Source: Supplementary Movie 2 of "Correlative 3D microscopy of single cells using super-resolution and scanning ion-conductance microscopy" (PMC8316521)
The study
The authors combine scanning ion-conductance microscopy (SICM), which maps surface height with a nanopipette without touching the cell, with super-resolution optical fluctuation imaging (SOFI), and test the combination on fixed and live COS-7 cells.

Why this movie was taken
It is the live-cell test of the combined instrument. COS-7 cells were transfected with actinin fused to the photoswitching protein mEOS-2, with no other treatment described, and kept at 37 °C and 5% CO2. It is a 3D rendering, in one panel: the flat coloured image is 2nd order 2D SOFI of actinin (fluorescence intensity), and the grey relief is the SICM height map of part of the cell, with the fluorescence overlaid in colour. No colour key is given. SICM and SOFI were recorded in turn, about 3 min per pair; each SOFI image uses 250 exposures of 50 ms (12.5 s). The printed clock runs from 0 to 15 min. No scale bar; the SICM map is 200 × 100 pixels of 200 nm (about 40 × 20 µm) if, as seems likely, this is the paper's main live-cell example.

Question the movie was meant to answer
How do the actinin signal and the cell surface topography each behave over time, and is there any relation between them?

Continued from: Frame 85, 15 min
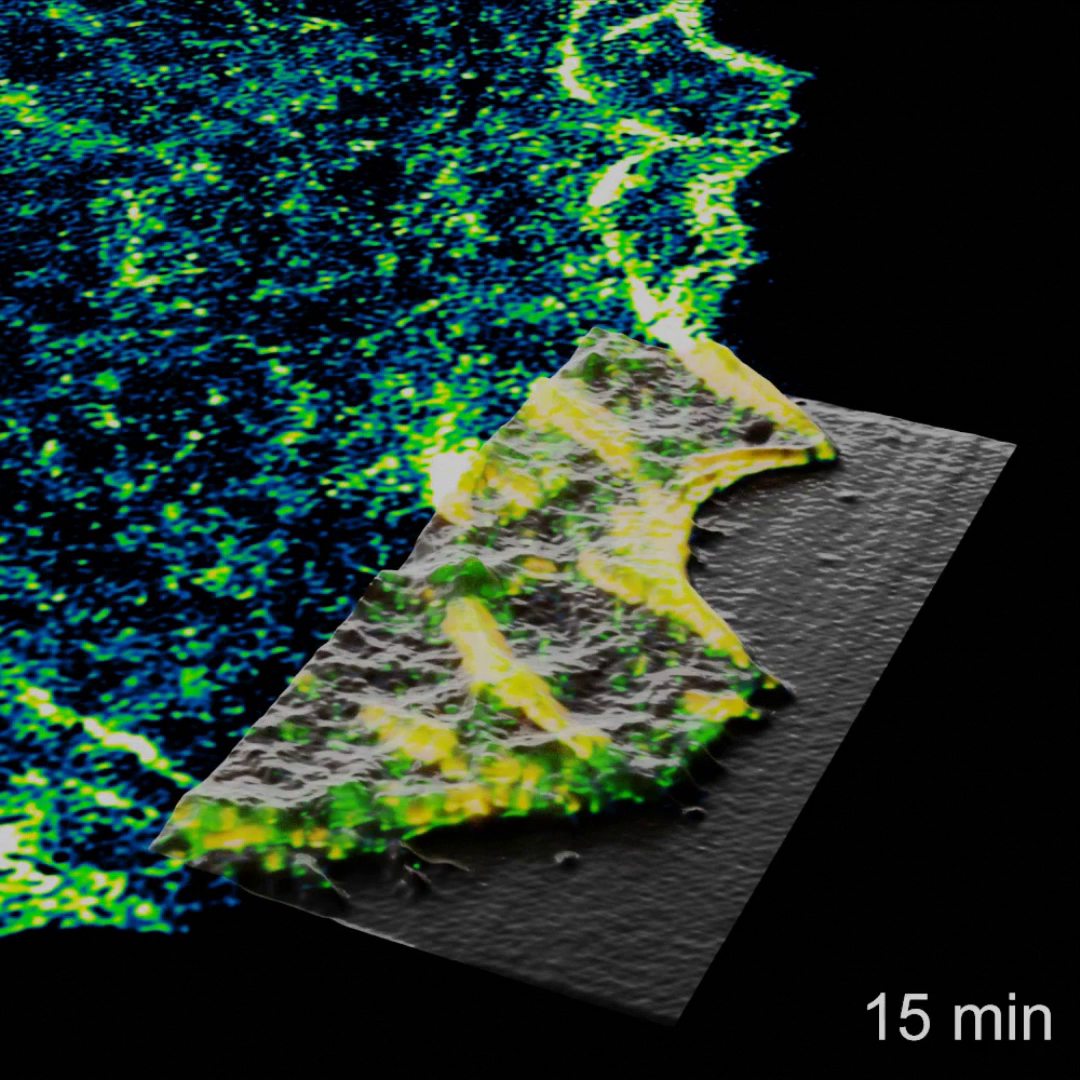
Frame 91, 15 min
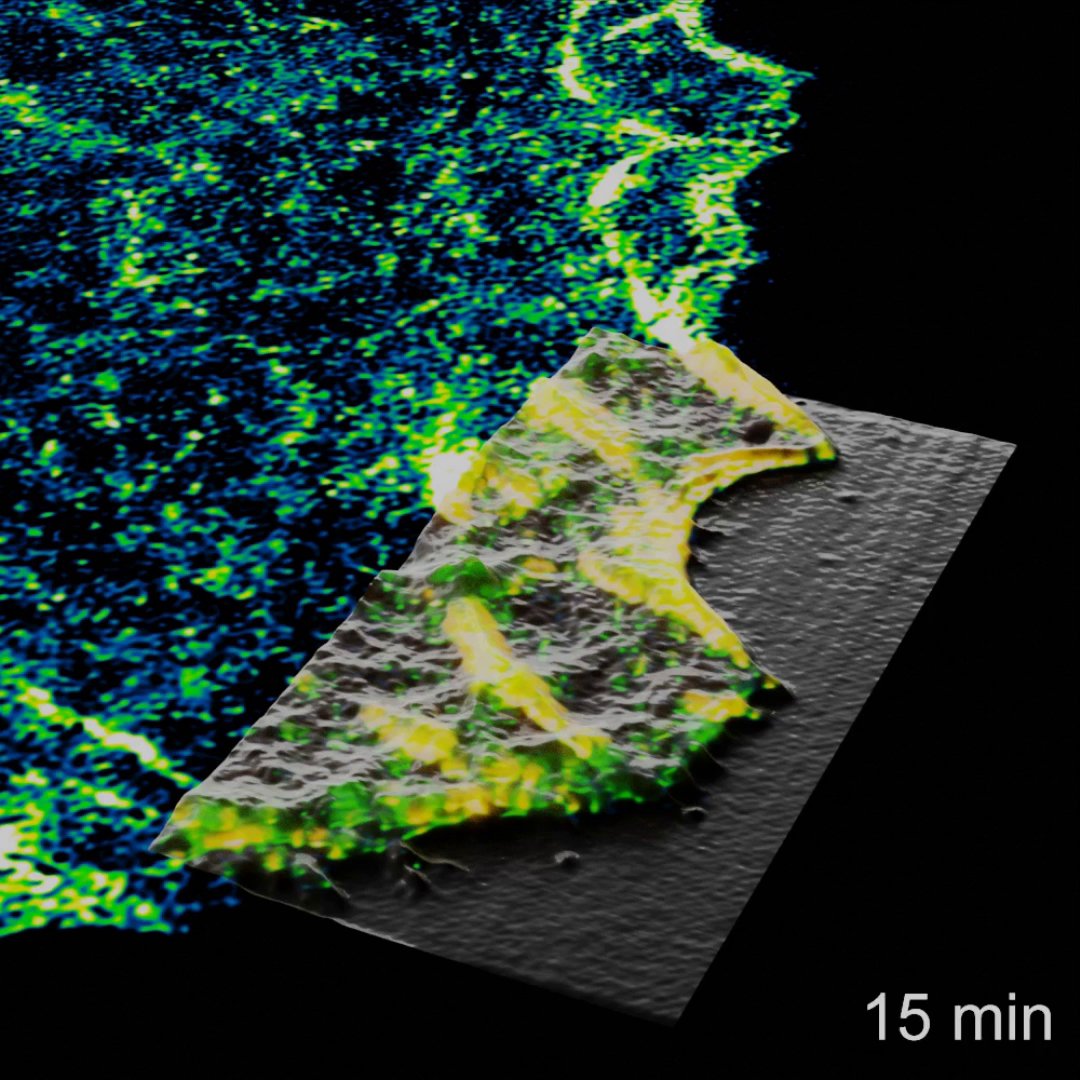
The cell shows no further change. The clock still reads 15 min, and the actinin bundles, interior speckle, ridges and retracted lower margin match the previous view, so this is the same SICM and SOFI pair held on display. It cannot show whether withdrawal has stopped, whether the strands left on the substrate will detach, or whether the pit behind the upper corner lasts.

One limit applies to the whole series. The actinin image is flat and is draped over the height map, so it does not show whether crosslinker under a ridge lies at the upper cortex or in bundles near the substrate. My reading of the long central ridge as membrane over a stable bundle therefore remains an inference from shared position and persistence. The belt along the lower rim needs the same caution, because draping a flat signal over a steep edge could make it look more continuous.

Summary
COS-7 cells shape their spread margin with actin filaments, which actinin crosslinks into bundles that resist load while remaining remodelable. At 0 min actinin-rich bands run along the edge and raised ridges, while inner mounds carry moderate actinin and flaps beyond the concave edge almost none. By 3 min one mound has flattened and lost its actinin, and another, weakly labelled, has swelled beside the central ridge. At 6 min the ridge nearer the top is lower but keeps its actinin, and the flaps have shrunk to points. By 9 min that ridge's bundle has parted from the concave-edge band. Mounds at the map's inner border change shape at each step and are nearly gone by 15 min, but cannot be followed as one structure. A thin, actinin-poor tip, sharpest at 9 min, is withdrawn by 12 min. The lower margin draws in, and at 15 min it leaves thin strands behind an actinin-rich rim. The central ridge lasts throughout, but from 9 min actinin fills across it, and it ends shorter and slightly further inward. Myosin-driven contraction probably contributes, but myosin is unlabelled.

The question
The movie answers partly. Actinin and height both combine a persistent framework with changes between successive 3 min pairs. They are related but not proportional: long ridges carry dense actinin throughout, one mound loses height and actinin together between 0 and 3 min, and the inner-border peak and its actinin decline together from 9 to 15 min. They separate when a mound rises with little actinin (3 min), when the upper ridge flattens but keeps its actinin (6 min), and when flaps, points and the lower tip contain little actinin (0 to 9 min). One cell, sequential recording, uncalibrated display and fluctuating SOFI signal prevent measuring correlation or assigning cause.

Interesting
1. The cell withdraws the flaps on its concave edge and smooths it into an actinin-lined arc between two corners from 0 to 15 min. This suggests a contractile bundle spanning two adhesions (moderately sure). Label paxillin and myosin II, then inhibit myosin or cut the arc with a laser; the arc should relax.

2. The cell withdraws its lower margin while the central ridge shortens mainly from its outer end and its actinin fills across its width. The retraction is clear; retraction fibres are likely, and condensation of the bundle is a guess, because a lower ridge or brighter display could look alike. Image membrane, adhesions and actin faster, with calibrated height. Scanning without illumination, and imaging without scanning, would test whether light or the pipette provokes withdrawal.

3. The cell shows a dark pit behind its upper corner at 15 min only. It could be a membrane invagination, a macropinocytic cup, a thinning hole or a scan error (low confidence). Repeat the scan at finer spacing with a membrane dye and fluid-phase dextran; uptake would favour macropinocytosis.

